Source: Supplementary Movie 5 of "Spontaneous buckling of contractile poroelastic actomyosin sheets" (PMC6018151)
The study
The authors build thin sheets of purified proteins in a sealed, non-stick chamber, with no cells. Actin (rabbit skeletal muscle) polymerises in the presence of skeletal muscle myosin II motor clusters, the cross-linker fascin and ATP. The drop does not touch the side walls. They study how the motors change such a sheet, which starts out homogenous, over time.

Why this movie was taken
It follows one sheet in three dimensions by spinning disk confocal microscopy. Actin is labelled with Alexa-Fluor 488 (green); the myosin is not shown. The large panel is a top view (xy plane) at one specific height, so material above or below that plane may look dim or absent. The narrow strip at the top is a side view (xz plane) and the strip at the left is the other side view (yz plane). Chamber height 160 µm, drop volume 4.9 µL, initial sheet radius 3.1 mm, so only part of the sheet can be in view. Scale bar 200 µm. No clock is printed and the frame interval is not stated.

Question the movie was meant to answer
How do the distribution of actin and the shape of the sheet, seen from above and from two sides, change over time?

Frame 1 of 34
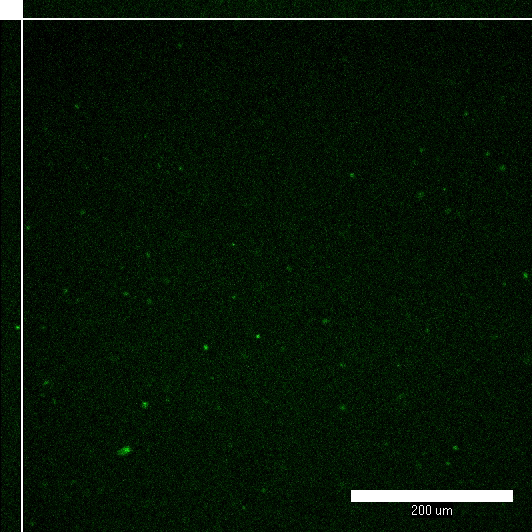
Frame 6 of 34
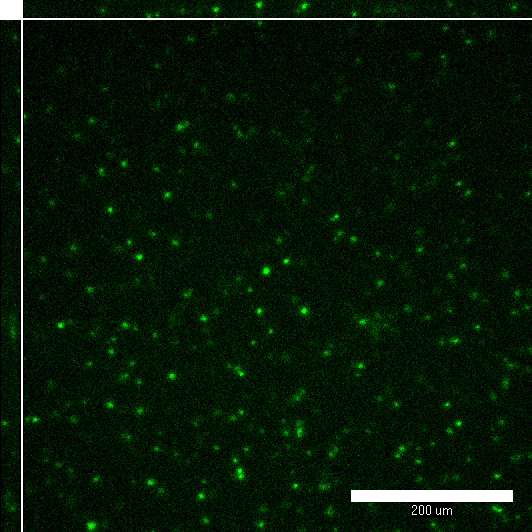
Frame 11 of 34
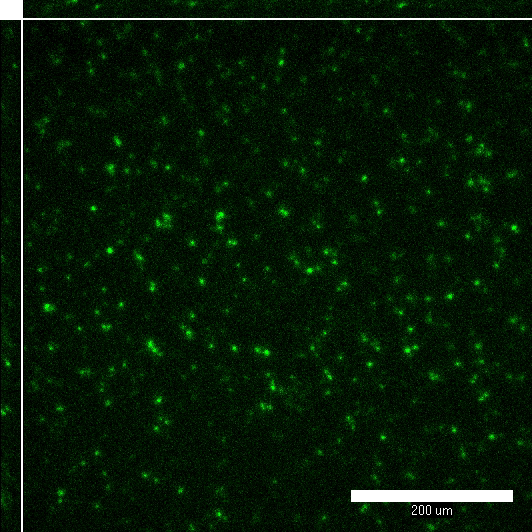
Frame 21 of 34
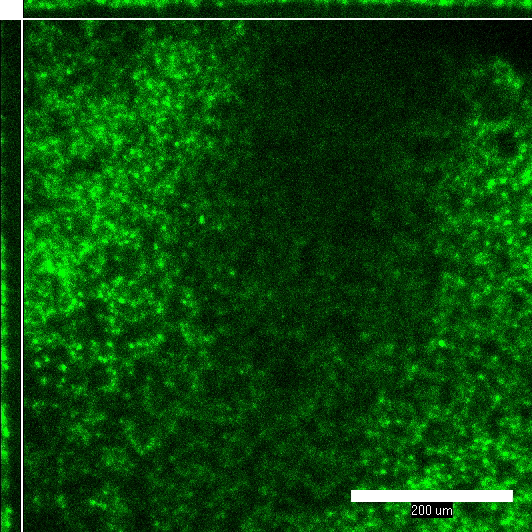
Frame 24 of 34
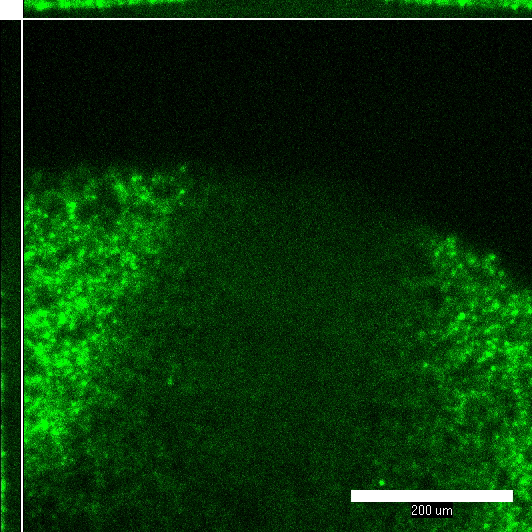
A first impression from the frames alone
The gel collapses across its thickness before it contracts in plane. Up to frame 9 the foci crowd into a narrower depth band while their in-plane spacing is unchanged (earlier measurements here and in the companion side-view movie). In-plane shortening is first detected at frames 10-11. Myosin stress should pull in all directions, so this order needs a cause. The natural inference is poroelastic: solvent escapes a thin sheet over a short distance through its faces but over millimetres through its rim. That would make geometry and solvent drainage, and not motor orientation, set the sequence.

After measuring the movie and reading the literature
Protein gel thins before it shrinks sideways
In one sheet of purified actin and myosin, the gel collapses through most of its thickness with almost no sideways shrinkage and only then contracts in plane; the source paper already reports, plots and models this order.

The order is real in the one gel that can be tested, and the paper already reports it. The causal tests (several heights, beads in z, a myosin-free side view) cannot be run on these movies, so the mechanism stays inferred.

The movie shows a patch of a contracting actin-myosin sheet. Movie 4 is a side view of the same gel, sampled five times more finely. Between Movie 4 frames 19 and 43 (main frames about 5 to 9) the half-maximum band narrows from 15.8 to 8.8 z-slices. Individual foci agree: in four windows their depth spread shrinks to 0.67-0.80, while x-spacing changes by 1% or less. The upper third moves down in 49 of 49 cases and the lower third up in 43 of 49; static and rigid-drift controls give no shrinkage, and an imposed 0.70 is recovered. This is compression, not drift, and hard to square with settling. About half of the foci are lost in each window.

From above, 149-169 matched foci per step show 0.7-1.0% expansion over frames 5-9, then shortening at 10-11 (6.1% in x, 1.3% in y). The focal window jumps at frame 10, but in the side view x-strain is already -1.1% per 27.5 s just before the jump and grows to about -14%. Against a strict sequence, thinning still runs at 2.4% per 5.5 s when in-plane shortening begins. It is mostly, not wholly, finished.

The paper says lateral contraction 'started only after the vertical contraction was essentially completed', plots it in Fig. 2b, and repeats it in Supplementary Figs 6 and 7. Its Supplementary Notes derive a fast mode in z and a slow diffusive mode in plane for a thin slab under isotropic stress. The reader's broad idea is therefore the authors' own.

The narrower claim, that drainage distance sets both times, is weak. One diffusion constant would give a ratio below 0.001 (my estimate); the paper measures 32 s against 105 s. Lateral motion is nearly absent until about 300 s and then accelerates. The z-strain rate also climbs from zero, a rise that the paper could not reach from the gel faces. Both suggest that stress build-up, or release of a held rim, shapes the timing. The authors' own fast rate gives about 1 s with their table (my arithmetic), so the vertical time is unexplained in number.

Nearest other work opened: contracting microtubule networks whose time did not depend on channel height. Verdict: confirmed, in the source paper, mechanism partly supported.

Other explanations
1. SETTLING. For: later on, upper foci move more than lower ones (+3.1 and -0.8 slices, frames 18-27). Against: lower third moves up in 43 of 49 cases; early motion is nearly symmetric (+1.5, -1.9). No myosin-free side view exists, so not fully closed. About 3%.
2. FOCUS DRIFT, FADING, TRACKING BIAS or REFOCUS. For: refocus and blank frames exist; half of foci are lost. Against: static and rigid-drift controls give 1.00; in-plane onset starts before the refocus. About 2%.
3. STRESS RAMP with catch bonds: lateral motion waits until stress builds. For: z-rate rises from zero, lateral velocity rises linearly, and the paper's own model. Against: by itself it does not say why z goes first. Likely acts together with the best explanation.
4. RIM HELD at the drop edge, then released. For: abrupt onset, slightly positive in-plane strain before it. Against: rim not in view before onset; the paper says contraction starts at the boundary. About 15%, untested.
5. PATCH reached late by a contraction that starts at the rim. For: contraction begins at boundaries. Against: the authors' spot near the boundary is also nearly still to about 300 s. May shift the exact onset time.

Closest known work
Nearest: PMC6018151 (source; opened). Same gel, same order, same poroelastic framework. It differs from the reader's idea only in that its fast z rate (mu/eta) does not depend on thickness. Left as new: only a small measurement, the rise of the z-strain rate from zero read from foci, which the paper says its face measurement could not reach. PMC4764591 (Foster 2015; opened): contracting microtubule networks in thin channels; time against channel width and height tested viscoelastic and poroelastic laws, rejected both, and found no height dependence. It is the kind of test the reader proposes, in another system, without thickness-first order. PMC5067607 (Schuppler 2016; opened by keyword, no match for thickness, height, vertical or poroelastic): boundaries steer contraction of actin gels. PMC5007339 and PMC3388086: not opened, search openings only.

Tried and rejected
Affine matching across main frames 4-5, 9-10 and most of 11-19 gave matches near chance or scale at the search limit; discarded. Half-maximum thickness after Movie 4 frame 45 not used (upper face out of view) and after 120 is widened by buckling. z-rates at frames 13-19 rest on 10-12 foci and are not used. Early Movie 4 x-stretch of 1.016±0.004 (frames 1-9, n=32) and main frames 1-2 exx +0.7% show small early in-plane expansion, cause unknown. The unequal -6.1% x and -1.3% y at main 10-11 is one interval with large translation and was not pursued. Eight literature searches found no separate thickness-first report.

